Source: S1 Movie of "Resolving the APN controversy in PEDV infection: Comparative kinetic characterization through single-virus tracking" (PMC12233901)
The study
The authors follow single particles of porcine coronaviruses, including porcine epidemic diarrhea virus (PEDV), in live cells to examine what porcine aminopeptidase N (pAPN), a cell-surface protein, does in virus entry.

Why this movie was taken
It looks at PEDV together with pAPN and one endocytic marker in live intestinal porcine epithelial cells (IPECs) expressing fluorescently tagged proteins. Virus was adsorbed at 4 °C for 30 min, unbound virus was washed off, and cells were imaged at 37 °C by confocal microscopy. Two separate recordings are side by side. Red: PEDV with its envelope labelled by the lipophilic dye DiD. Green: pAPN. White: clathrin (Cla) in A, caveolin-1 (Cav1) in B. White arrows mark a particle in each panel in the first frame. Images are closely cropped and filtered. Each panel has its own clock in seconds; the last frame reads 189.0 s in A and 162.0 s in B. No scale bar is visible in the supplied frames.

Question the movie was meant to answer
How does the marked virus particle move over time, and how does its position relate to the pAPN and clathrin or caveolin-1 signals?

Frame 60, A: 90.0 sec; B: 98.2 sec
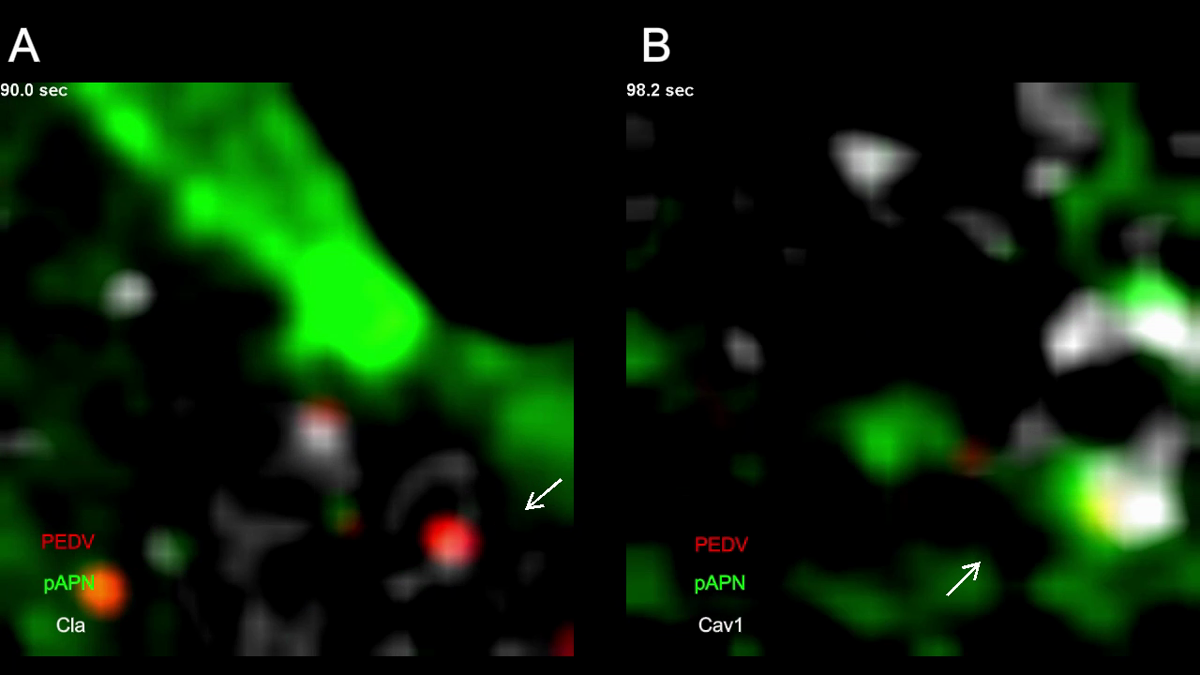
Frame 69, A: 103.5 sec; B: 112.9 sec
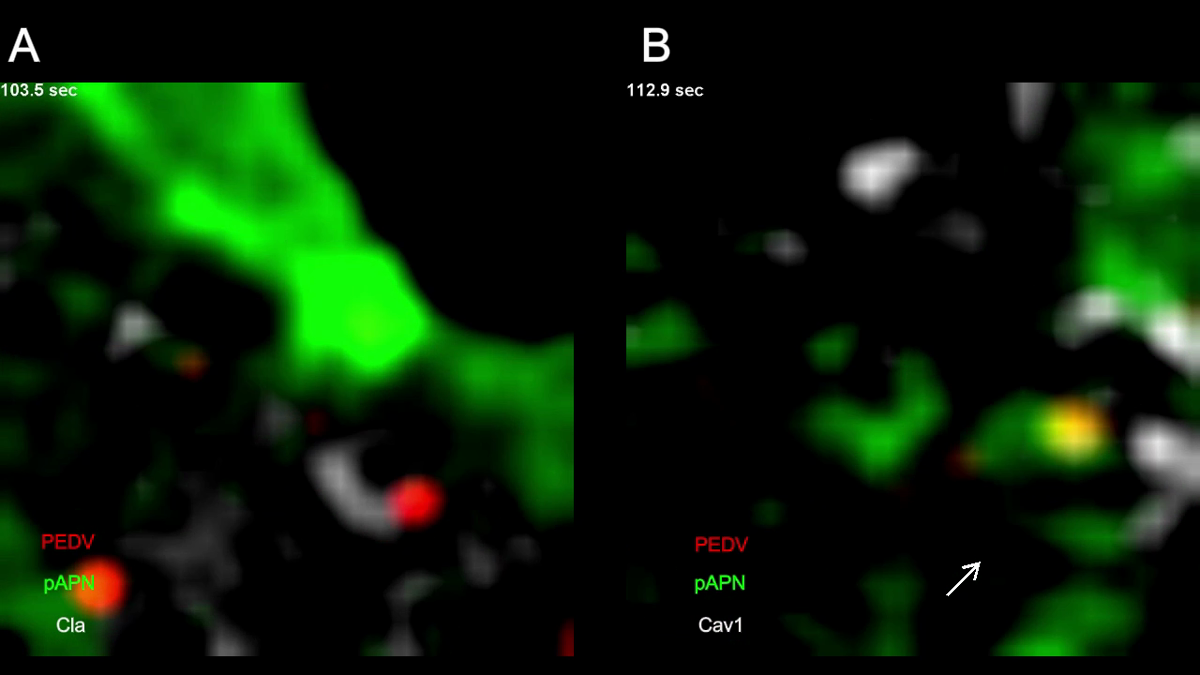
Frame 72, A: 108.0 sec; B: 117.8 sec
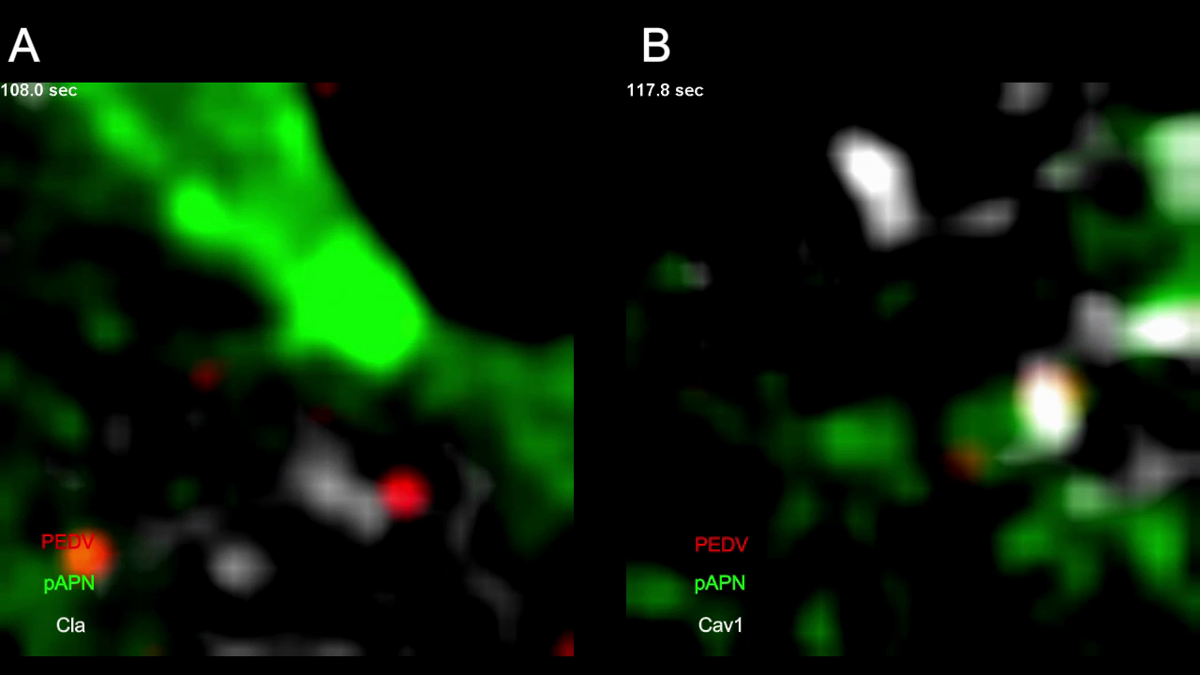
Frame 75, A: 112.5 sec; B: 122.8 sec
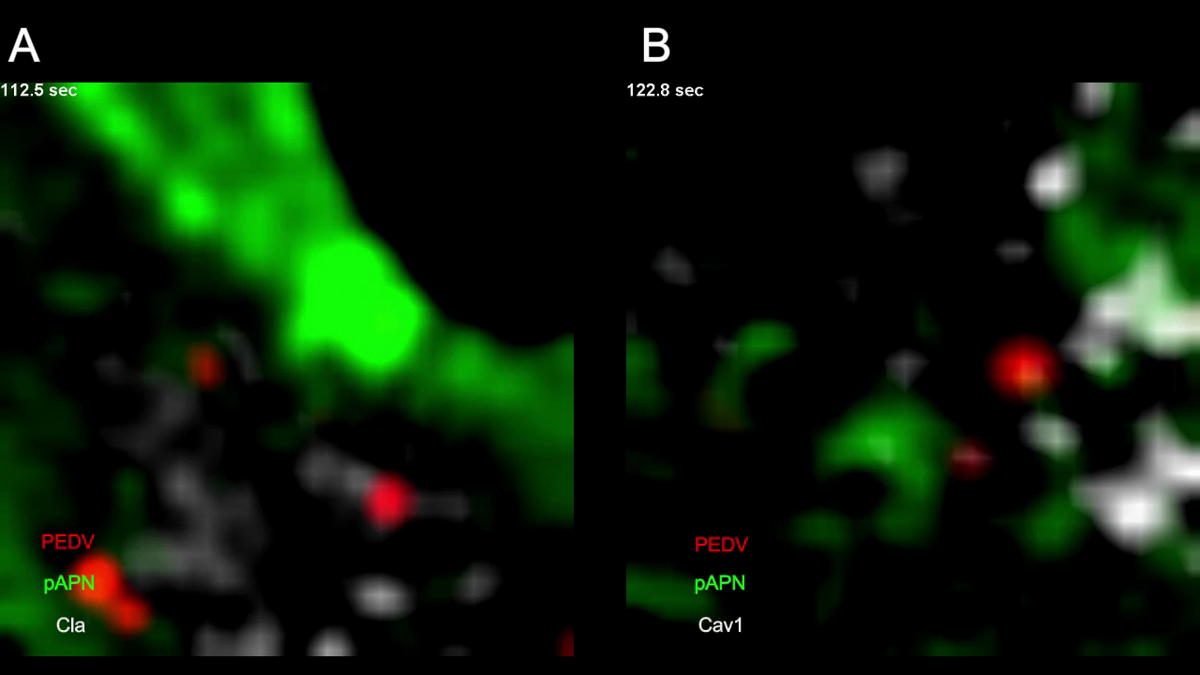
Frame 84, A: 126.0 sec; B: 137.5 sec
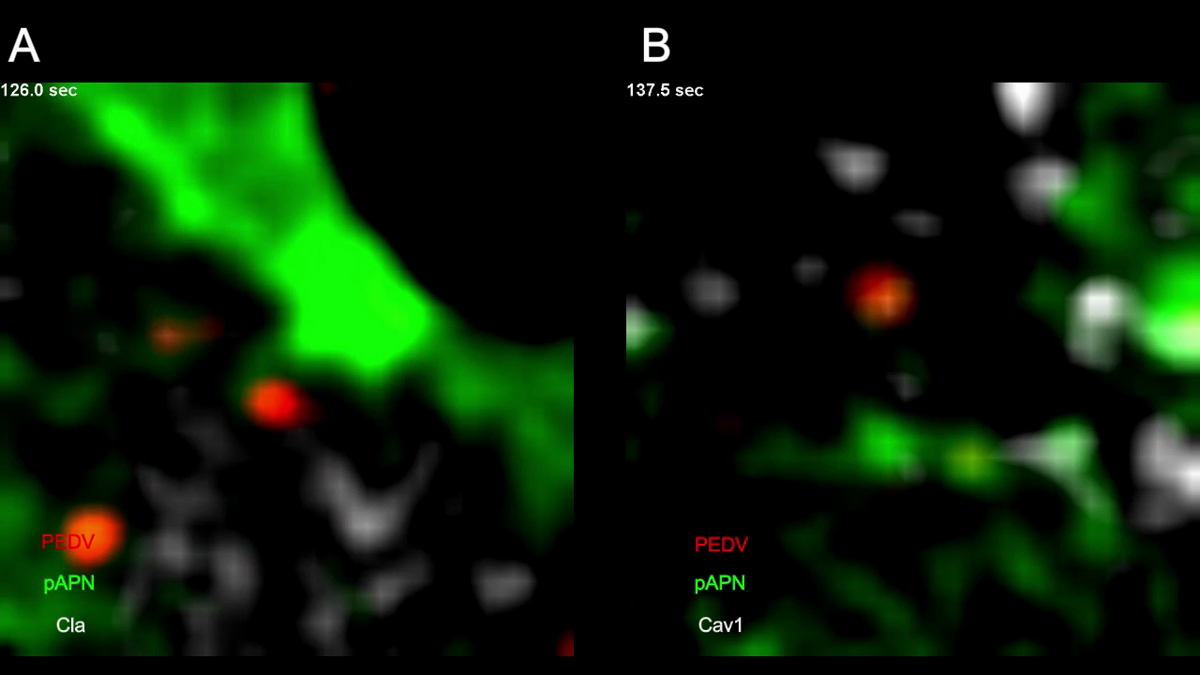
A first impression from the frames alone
A small DiD/pAPN spot and the marked virion travel the same corridor about 25 s apart and end at nearly the same place. Seen: a faint spot carrying DiD and pAPN lies among clathrin structures at 90.0 s. Spots at 94.5, 99.0 and 103.5 s line up in one direction, parallel to the band, in steps of roughly one to two particle diameters. The spot then stays nearly still. The notes do not follow this mover. Between 117.0 and 135.0 s the probable marked virion takes a parallel path less than about one diameter away and stops beside the same place. Inference: two cargoes using one corridor points to a shared cytoskeletal track better than independent surface sliding does. Linking the faint spots into one mover is itself an inference. An older faint spot near the endpoint could cause a false link.

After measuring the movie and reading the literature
Faint virus-dye spot precedes tracked virus nearby
In one cell, a faint spot carrying virus dye and the pAPN protein moved along the cell edge about half a minute before one tracked virus particle moved roughly the same way to nearly the same place, but this single pair is too weak to show that they used one track.

The tests that would settle a shared track, a labelled cytoskeleton, nocodazole and raw fast imaging, are not available. The one geometric test I could run did not favour it over ordinary movement along the cell edge.

What is seen is one pair of runs in one cell. After removing the clathrin signal, a faint spot with virus dye and pAPN appears at 90.0, 94.5, 99.0 and 103.5 s, moving 63-95 px per step in nearly one direction. A stationary dye spot and the pAPN band rule out drift. Shuffling spot positions gave such a chain in 0.3% of runs, but I set the criteria after seeing it. The identity of the spot is less secure near its end: an older faint spot had been 34 px away, brightness varies, and pAPN mostly disappears after arrival.

The marked virion runs at 117.0-130.5 s, 10 degrees off the faint spot's direction, to a point about 0.3 um from it. The paths begin about 54 px apart and converge to 14 px, so 'within one diameter' is true for only two of four positions. The virion then moves further and back rather than stopping cleanly.

Coincidence this close arises in 5% of randomly directed runs, but in 10-29% of forward or edge-aligned runs. The pair was chosen after looking. Of three clear movers in the panel, two share the direction. No repeat was found in 0 of 4 other movies, or 11 judgeable panels, screened mostly by eye; in S5A a small spot runs parallel to the marked PEDV but elsewhere.

A stronger story, in which the virion meets the carrier and gains pAPN, is weakened because the virion had displayed pAPN at 27 and 76.5-81 s, and because the later rise begins before it arrives.

The source figure for this movie, Fig 4E-4I, was opened. It follows only the marked virion. By eye, the panel labelled 119 s resembles the movie at 76.5 s, and the plotted velocity peak is near 160 s rather than 117-130 s; raw data should be checked before reading anything into that.

Directed and reversing PEDV movement on labelled microtubules is published (PMC7872075, PMC6362069). What remains new is a description of one pair. The runs are real; a common track, its nature and the faint spot's identity are untested.

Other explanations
1) One shared filament (~20%). For: similar direction, convergence, end points 0.3 um apart; later movement back and forth near there. Against: 1 pair only; 0 of 4 other movies; paths start ~0.7 um apart; 10 deg difference; coincidence 5-29% by chance depending on assumptions.
2) False link (~15%). For: older faint spot at the end region, changing brightness, loss of pAPN after arrival, two spots there later. Against: 1 chain in the data versus 0.3% by shuffling, with criteria set afterwards.
3) Drift or whole-cell movement: rejected.
4) Independent surface sliding: not excluded; this is one of the ways two edge-guided runs could arise, and a single confocal view cannot separate surface from interior.
5) Repeated or spliced frames: none in panel A beyond the regular threefold repeat.
6) The faint spot is shed dye, a fragment or an out-of-focus virion: not excluded; it is much dimmer than the saturated marked particle.

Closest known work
Nearest, opened in passages: PMC7872075, single PEDV in Vero cells on labelled microtubules, moved by dynein and kinesin-1, one way or back and forth along the same or different microtubules. Same: directed and reversing PEDV movement. Differs: microtubules labelled and motors tested; no two-particle shared route in the passages read.
Also opened in passages: PMC6362069, quantum-dot PEDV along microtubules, 0.03-0.1 um/s, slower than here; PMC8092227, PEDV clathrin/caveolin entry with restricted then directed movement.
Not opened, search lists only: PMC11815683, PMC2592694.
Left as new: only the description of one faint DiD/pAPN spot preceding one virion along a cell edge. Searches for successive particles on one track found no direct match, but cover titles and abstracts only.

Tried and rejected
Rejected: drift; splicing in panel A. Linking by chance: unlikely at 0.3%, but with criteria set after looking. Corridor coincidence by chance: not rejected, 5-29% (the null in a check returned no numbers and was redone). Repeat in other movies: 0 of 4. Not run: sensitivity of the linking null to threshold and chain criteria; tracking of the other panels. Cannot be run from these files: cytoskeletal overlay, nocodazole, raw channels.

